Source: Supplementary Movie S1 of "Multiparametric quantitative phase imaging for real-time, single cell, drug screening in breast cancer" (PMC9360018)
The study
The authors use quantitative phase imaging, a label-free method that measures the phase shift of light through a cell and converts it to cell mass, to follow how cultured breast cancer cells (MCF-7, BT-474, MDA-MB-231) respond to drugs in 96-well plates.

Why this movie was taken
It shows one entire field of view of MDA-MB-231 cells, imaged as individual cells, in DMSO (the solvent control, no drug). No dye or fluorescent marker is used. Colour is mass per area in pg/µm², from dark blue (0, background) through light blue, white and yellow to dark red (about 1.7, top of the colour bar). Single panel, 10× objective, in an incubator at 37 °C. Imaging starts 3 h after solvent was added; each location was imaged every 20 min. The printed clock runs from 00 h to 72 h. Scale bar 200 µm.

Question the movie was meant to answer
How do the cells in a solvent-control field behave over the imaging period, in number, shape, position and mass density?

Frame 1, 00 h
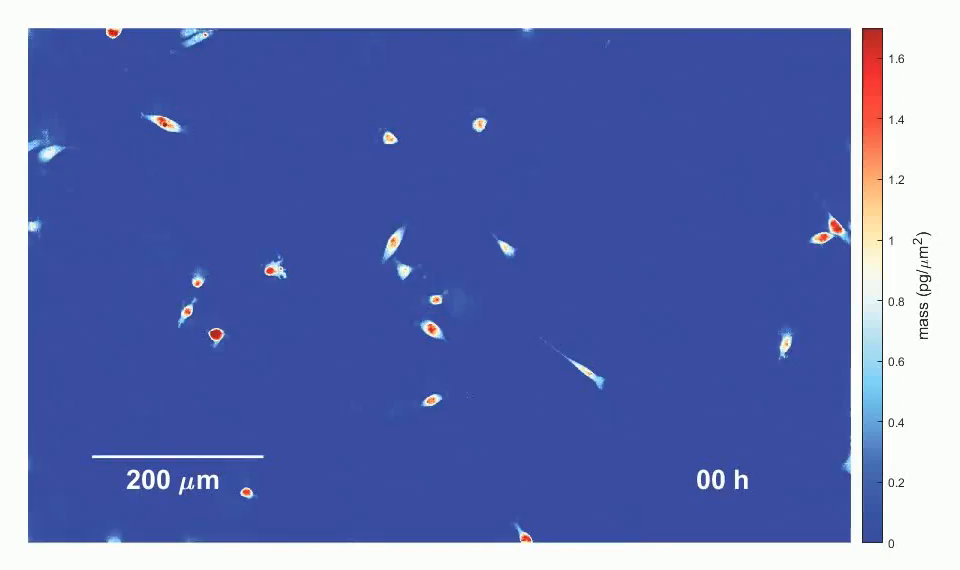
These are MDA-MB-231 cells, a triple-negative breast cancer line that, from other work, has little E-cadherin, carries activating KRAS and BRAF mutations, and tends to crawl as single mesenchymal cells rather than form epithelial sheets. Actin polymerisation pushes the front forward, adhesions grip the plastic, and myosin retracts the rear, while biosynthesis adds dry mass until each cell divides. Phase reports that dry mass per area, so a cell reads denser when it rounds up and thickens, without needing to gain mass. With only solvent present, the experiment sets the baseline for growth, division, motility and death against which drugs are judged.

Three hours after DMSO addition, the population is sparse, with roughly two dozen cells, mostly separate, leaving ample room to spread and divide. Many are spindle-shaped, with mass peaking over the thick nuclear region and thinning toward the tips. One has a broad end and a long, thin tail, the polarity expected of a migrating cell. Several are compact, and one is near the top of the density scale with a short protrusion; it may be weakly spread, preparing to divide or unhealthy. Another has a dense body beside a ragged, thin margin, possibly ruffling or blebbing. A single frame cannot separate these fates.

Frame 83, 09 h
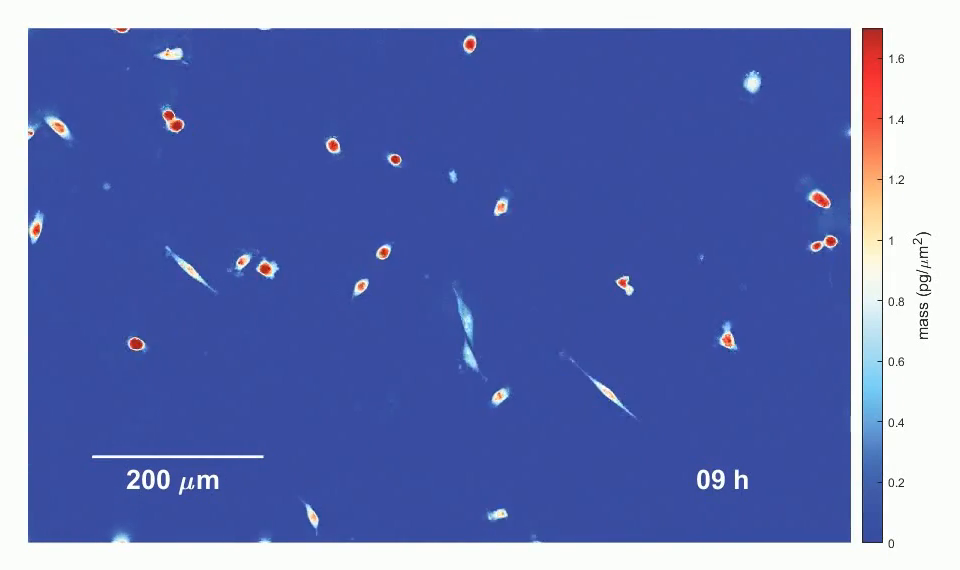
The solvent-control cells are cycling and migrating, and the clearest evidence is a division in the centre. A tapered cell rounds into a very dense sphere by 02 h, as mitotic cells do when they loosen adhesions and their cortex stiffens, and two small daughters replace it by 03 h. They stay close, respread from about 06 h and are long, thin spindles by 09 h. Their low density is expected from halved mass flattened over a large area, not from damage.

A neighbour rounds and is two small dense bodies by 05 h, probably daughters. These press together into one outline at 06–08 h before separating by 09 h, so a single outline is not always a single cell.

The very dense cell from 00 h crawls roughly 90 µm undivided. It spreads into a dense spindle more than once and rounds again by 09 h, so its density follows repeated spreading and contraction; unstable adhesion is plausible, and its fate is open. The ragged cell keeps remodelling its margin but barely travels, consistent with ruffling or blebbing without net traction. Cells also cross the field edges, so number alone does not measure proliferation.

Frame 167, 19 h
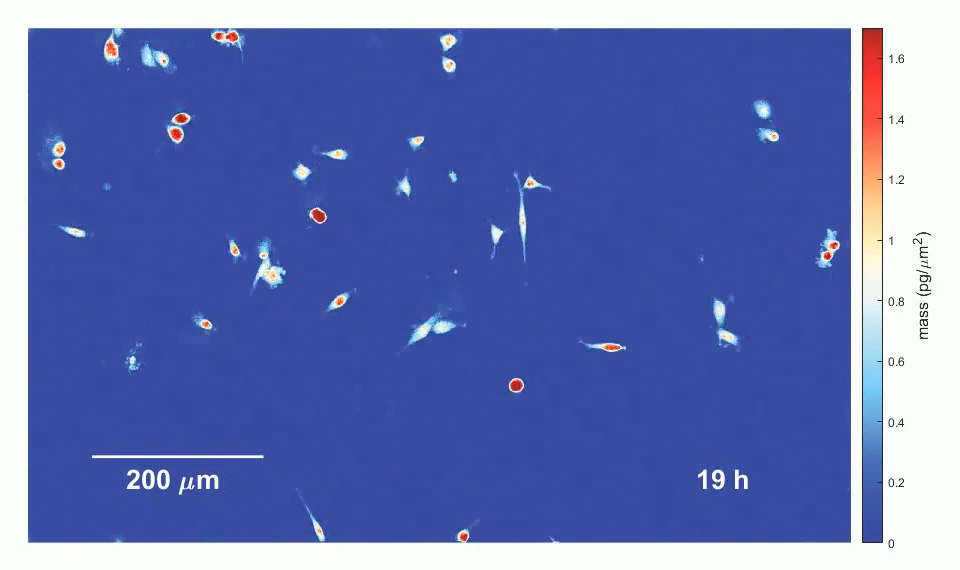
The control population is proliferating briskly: the field rises from roughly 31 to 40 cells, and many gains are visible divisions. The cell near the top edge becomes a dense sphere at 11 h and two cells by 12 h. The ragged cell's left neighbour rounds and divides by 13 h. Three central cells compact or round by about 14 h, and each is a small pair by 16 h. These daughters separate and flatten by 19 h, probably as adhesions reform and actin protrusions return. A spindle below centre has just rounded at 19 h, probably entering mitosis.

Rounding does not always mean division. One central cell stays compact and dense from about 12 to 19 h. It is one of the probable daughters born at 04–05 h, so at about 7 h old it is unlikely to be in mitosis, and weak attachment fits better. The first daughters contract and thicken, then respread without dividing, so density also tracks adhesion and contractility.

Death occurs without drug too: the very dense cell followed since 00 h, which kept spreading and rounding, breaks into a speckled body by 12 h and remains as low-mass debris. Apoptosis is plausible, but phase alone cannot identify the pathway.

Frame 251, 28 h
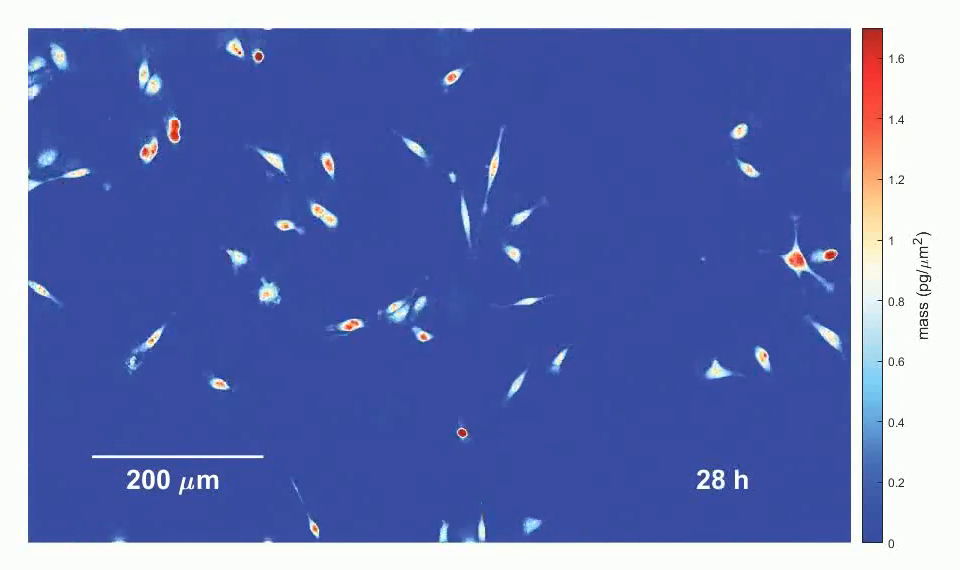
The control population keeps expanding, from about 40 to 48 cells, with division visibly contributing despite traffic across the edges. The spindle that had rounded at 19 h becomes two small cells by 20 h, confirming mitosis. In the central pair, one cell is a dense sphere at 23 h; by 25 h there are four small bodies, so both cells divided within about two hours. They are the sisters from the 02–03 h division and have stayed together throughout, so their cycle lasted about 22 h. Their progeny are flat and still close together at 28 h.

The persistently compact central cell remains dense until about 26 h, while its sister rounds and divides by 25 h, roughly 20 h after birth, so kin can also diverge. A spindle comes to lie against the compact cell from 20 h. It is an elongated, two-peaked body at 28 h: late division, two touching cells or two nuclei all remain possible.

Near the right edge, a large, dense cell enters the field and spreads into long processes by 28 h. Its size suggests possible polyploidy, but phase cannot show DNA content. The ragged cell still ruffles or blebs with little travel, so chronic margin activity is not an early sign of death.

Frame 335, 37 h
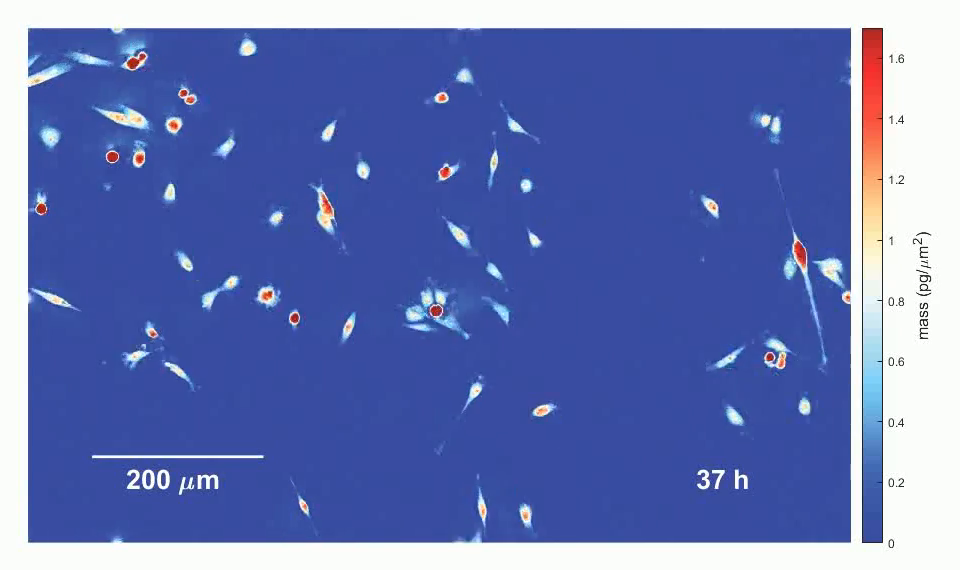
The control cells are in a busy spell of division, and the field rises from about 48 to 66 cells, roughly doubling since 09 h although cells also cross the edges. The ragged cell's left neighbour is a dense sphere at 33 h, two small bodies by 34 h and two flat, separating cells by 36 h. Several spheres and fresh-looking pairs at 37 h suggest that division continues out of phase. Progeny stay near their birthplace, so growth is patchy and a wide stretch remains empty.

Rounding is not enough to diagnose mitosis. Below centre, the two sisters from the 20 h division, already far apart, each contract into a small dense body for about three hours around 28–31 h and then spread again without dividing.

The two-peaked body seems to part into separate cells by 30 h, favouring division or contact over two nuclei.

The large right-hand cell stays undivided and dense while stretching about 240 µm tip to tip. Its body shuttles about 85 µm along this axis between 33 and 36 h, so it moves between its ends rather than being fixed. The ragged cell stays put; its density rises from 28 h while its summed mass stays near 400 pg, so contraction explains this better than growth.

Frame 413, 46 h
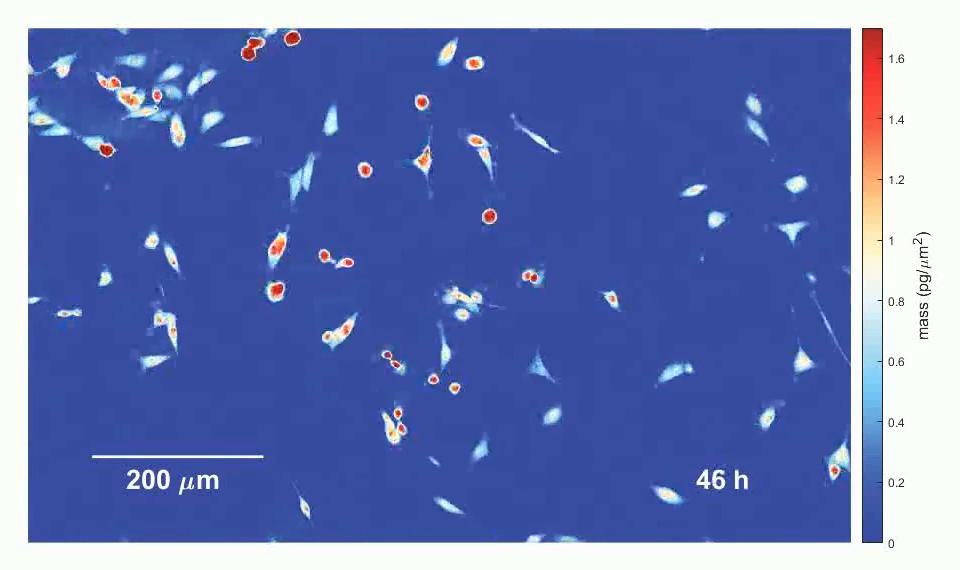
The control population is still cycling with no sign of arrest, rising from about 66 to roughly 80 cells despite losses across the edges. One isolated right-hand cell is a dense sphere and then two small bodies within 39 h, and these are two flat cells about 40 µm apart at 46 h. Several upper-left spheres at 42–43 h give way to a crowded patch of flat cells, probably mostly their progeny, so proliferation remains clustered. One dense round cell there seems to persist from about 40 to 46 h, possibly delayed in mitosis or poorly attached.

The ragged cell loses its ruffles and is a smooth sphere at 43 h, throws out a thin strand and ragged pieces at 44 h, rounds again and has a scalloped margin by 45 h. Its area falls by about a third while its summed mass stays near 400 pg, so it contracts and blebs without clear division after more than 40 h. A brief interphase contraction and a failed mitosis both fit. The body above it at 46 h is another cell that has crawled down, not a daughter. Cycle length evidently varies widely.

The large right-hand cell's body travels about 130 µm between 37 and 41 h, then slips past the field edge, trailing a long, thin process.

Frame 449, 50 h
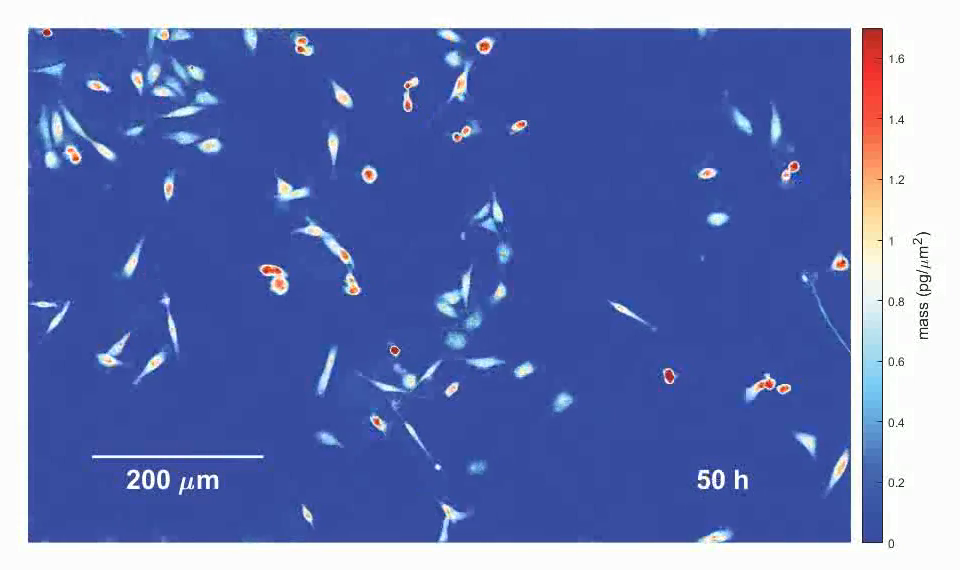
The control population keeps cycling 53 h after solvent addition, rising from roughly 80 to about 90 cells despite edge traffic, with mitosis and respreading side by side. The ragged cell's upper neighbour shows the sequence: spread at 46 h, a dense sphere beside it by 47–48 h, two small bodies by 49 h. The dense sphere in the upper-left patch becomes a tight pair by 48 h, so delayed mitosis is likelier than poor attachment. Three right-hand cells round and split between 49 and 50 h; in one, the new sisters press together and look like a single dense body again at 50 h.

Below centre, small dense pairs flatten into thin spindles and low-density discs by 50 h, probably as cortical tension falls and adhesions rebuild. One small daughter there stays round and dense after its sister has flattened, so sisters need not respread together.

The ragged cell keeps a scalloped margin and stays single, so its contraction at 43–45 h did not produce daughters. Failed mitosis remains possible; phase cannot show its DNA.

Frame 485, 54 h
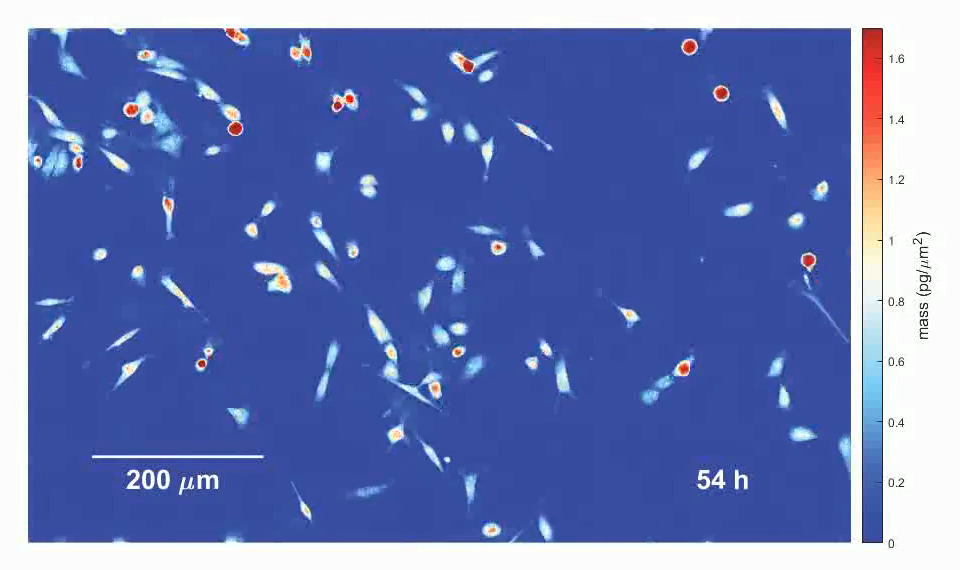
The control population is still dividing 57 h after solvent addition, rising from about 90 to roughly 100 cells despite edge traffic. A spindle above the ragged cell shows how quick mitosis can be: it thickens by 52 h, is a dense sphere by 53 h and two bodies within the hour, and the daughters are about 30 µm apart by 54 h. The round cell to its upper right has been compact since about 41 h, but it swells into a full, dense sphere only at 52 h and has split by 53 h. Its long compact phase was therefore weak spreading, and its mitosis was just as brief. Its daughters are already pale by 54 h, as expected when respreading thins a halved mass.

Two flat upper-right cells become dense spheres between 53 and 54 h, probably entering mitosis, so divisions remain unsynchronised.

The ragged cell stays undivided through all this, so it is either cycling very slowly or arrested. A small, very dense cell below it, one of a pair born by 46 h, stays round until 53 h and only then pales and spreads at 54 h. Daughters can evidently take hours to rebuild their adhesions, so a small dense sphere need not be mitotic or dying.

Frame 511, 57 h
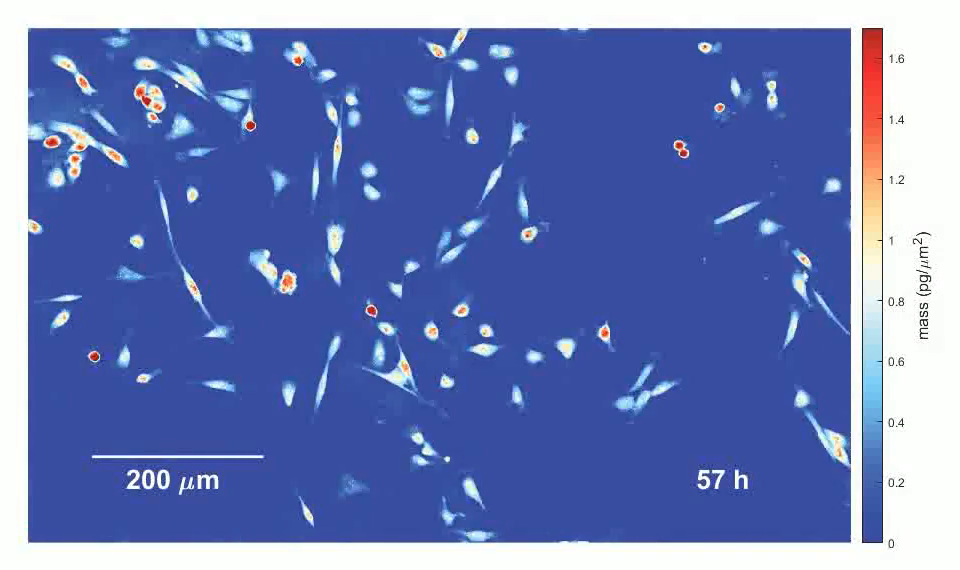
The control cells are in another burst of division 60 h after solvent addition. I can follow about ten divisions in three hours, and the field rises from roughly 105 to 117 cells although cells also cross the edges. Both upper-right spheres give pairs by 55 h, confirming mitosis, and the neighbouring spindle follows by 56 h. A spindle right of the ragged cell runs the whole sequence fastest: dense at 55 h, a sphere by 56 h, two small bodies soon after, and two pale, separating cells at 57 h. Cortical tension probably drops quickly at mitotic exit, letting adhesion and spreading resume.

Sisters need not respread together. Of the pair at upper centre, one flattens by 55 h while the other stays compact until about 56 h. Near the upper-left patch, a small dense body remains after its sphere splits; slow respreading or early death are both possible.

The ragged cell remains undivided and scalloped, strengthening the case for a very slow cycle or arrest.

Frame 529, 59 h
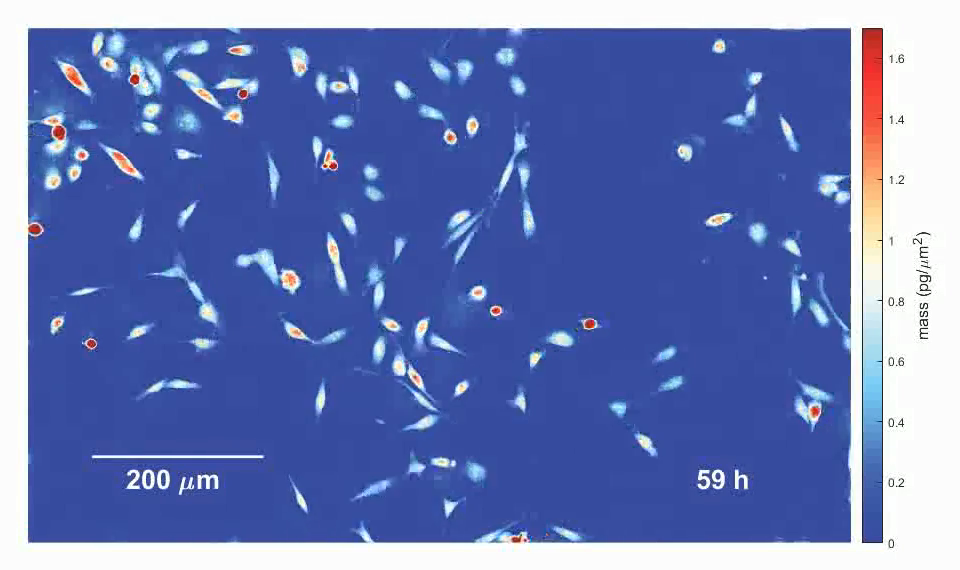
The control population is still pairing mitosis with migration 62 h after solvent addition, and the field rises to about 124 cells. The long spindle at upper centre withdraws its processes and thickens by 58 h, becomes a dense sphere, and by 59 h is an uneven cluster of compact bodies. It is probably dividing, though the irregular shape leaves abnormal division possible. In the upper-left patch, the tight cluster of dense bodies separates into mostly pale cells by 58 h, consistent with respreading daughters.

Left of the ragged cell, what looks like one migrating cell with a process about 180 µm long is two cells in line. A daughter born nearby at 55 h has stretched until it meets the tail of a branched cell, and its denser part runs about 55 µm toward that cell between 57 and 58 h. It probably crawls along its neighbour's process as its rear retracts, though no adhesion or myosin marker is present.

Compact does not mean mitotic. The central sphere lengthens again without an evident split. A small dense cell at lower left, which rounded from a narrow spindle by 56 h, stays round and single throughout. It carries roughly half the mass of spheres that divide, which argues against mitosis and favours poor attachment or early death. The ragged cell remains scalloped and undivided.

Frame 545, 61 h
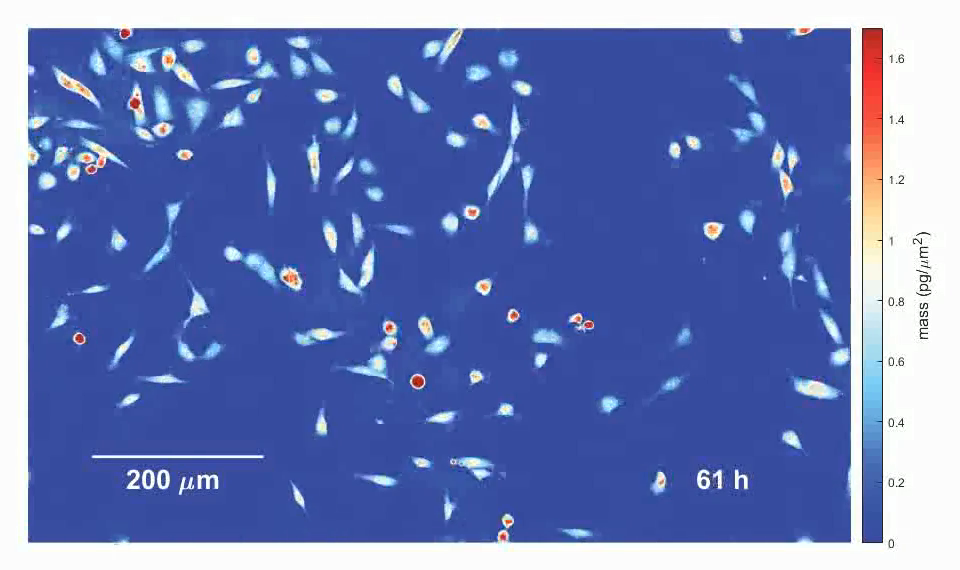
The control population is still cycling 64 h after solvent addition, with several divisions finishing in about two hours while the total reaches about 130 despite edge traffic. The irregular upper-centre cluster resolves into two bodies by 60 h and two spindles by 61 h, so I no longer favour abnormal division. The dense sphere at the left edge is a pair by 60 h and two pale, flat cells by 61 h, as expected when adhesions rebuild and halved mass spreads out. Right of centre, a dense cell loses its processes, rounds by about 60 h and is two small bodies at 61 h. A spindle in the central cluster has just become a very dense sphere, probably entering mitosis.

Rounding is again not enough to diagnose mitosis: a cell below the long upper-centre spindles compacts at 60 h and is flat by 61 h with no second cell evident, consistent with transient contraction.

The lower-left round cell and the scalloped ragged cell both remain undivided.

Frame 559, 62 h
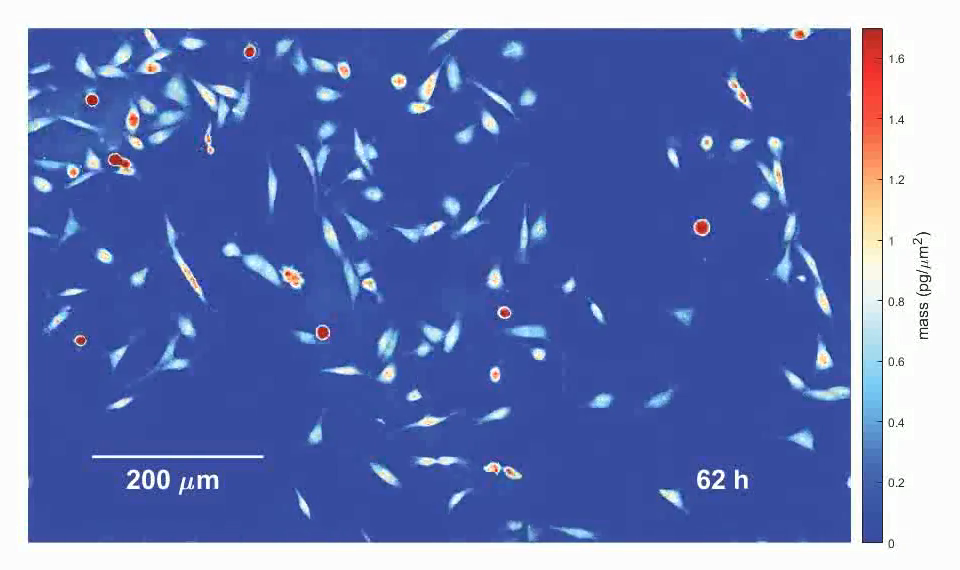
The control population is still dividing 65 h after solvent addition, with cells entering, finishing and leaving mitosis within about an hour while the total reaches about 135. The very dense sphere in the central cluster splits into two small bodies that soon pale, confirming mitosis. A bottom-centre spindle thickens, rounds and becomes two dense bodies by 62 h. The small pair right of centre is further on: the daughters turn into pale spindles and move about 45 µm apart, probably as rebuilt adhesions give actin protrusions traction.

New cells are probably entering mitosis as well: the large right-hand cell withdraws its points into a sphere, and a spindle below the ragged cell rounds.

On the left, a tailed cell and the pale cell above it come into line and overlap, so they look like one dense, narrow spindle. Its summed mass, about 550 pg, matches the two cells when apart at 61 h, about 200 and 335 pg. The density rise therefore comes from two cells in the same light path, not from growth or contraction. A small compact cell beside the upper-left patch becomes two uneven beads; abnormal division or fragmentation remain possible. The ragged and lower-left round cells are unchanged.

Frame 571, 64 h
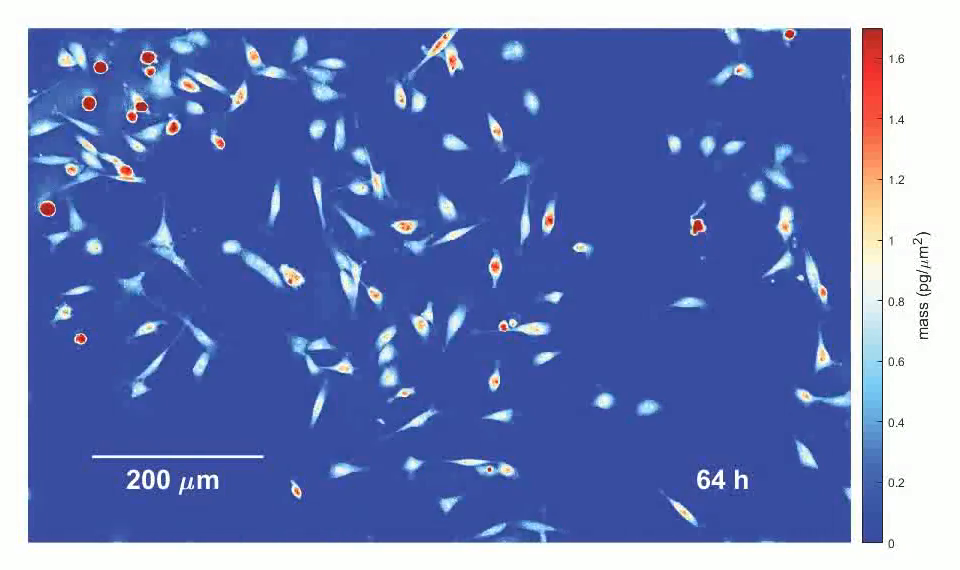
The control population still divides and remodels 67 h after solvent addition. The sphere below the ragged cell, mitotic as suspected, gives compact bodies by 63 h and pale, branched cells by 64 h, probably as rebuilt adhesions let the daughters spread. In the upper-left patch, a dense oval cell rounds by 63 h and is a tight pair at 64 h. Fresh spheres beside it and at the left edge suggest more mitotic entry, though a nearby sphere stays round and unsplit throughout.

The large right-hand cell holds its sphere into 63 h, then becomes a smaller, irregular dense body with a short process; early division, respreading and abnormal exit remain possible.

The dense left-hand spindle resolves back into its two cells: by 64 h a triangular, branched cell lies above a thin spindle. Its density falls while its summed mass stays near 550 pg, as expected when overlapping cells slide apart. The two uneven beads give way to one compact, then elongating cell, weakening my fragmentation reading.

The ragged and lower-left round cells remain undivided.

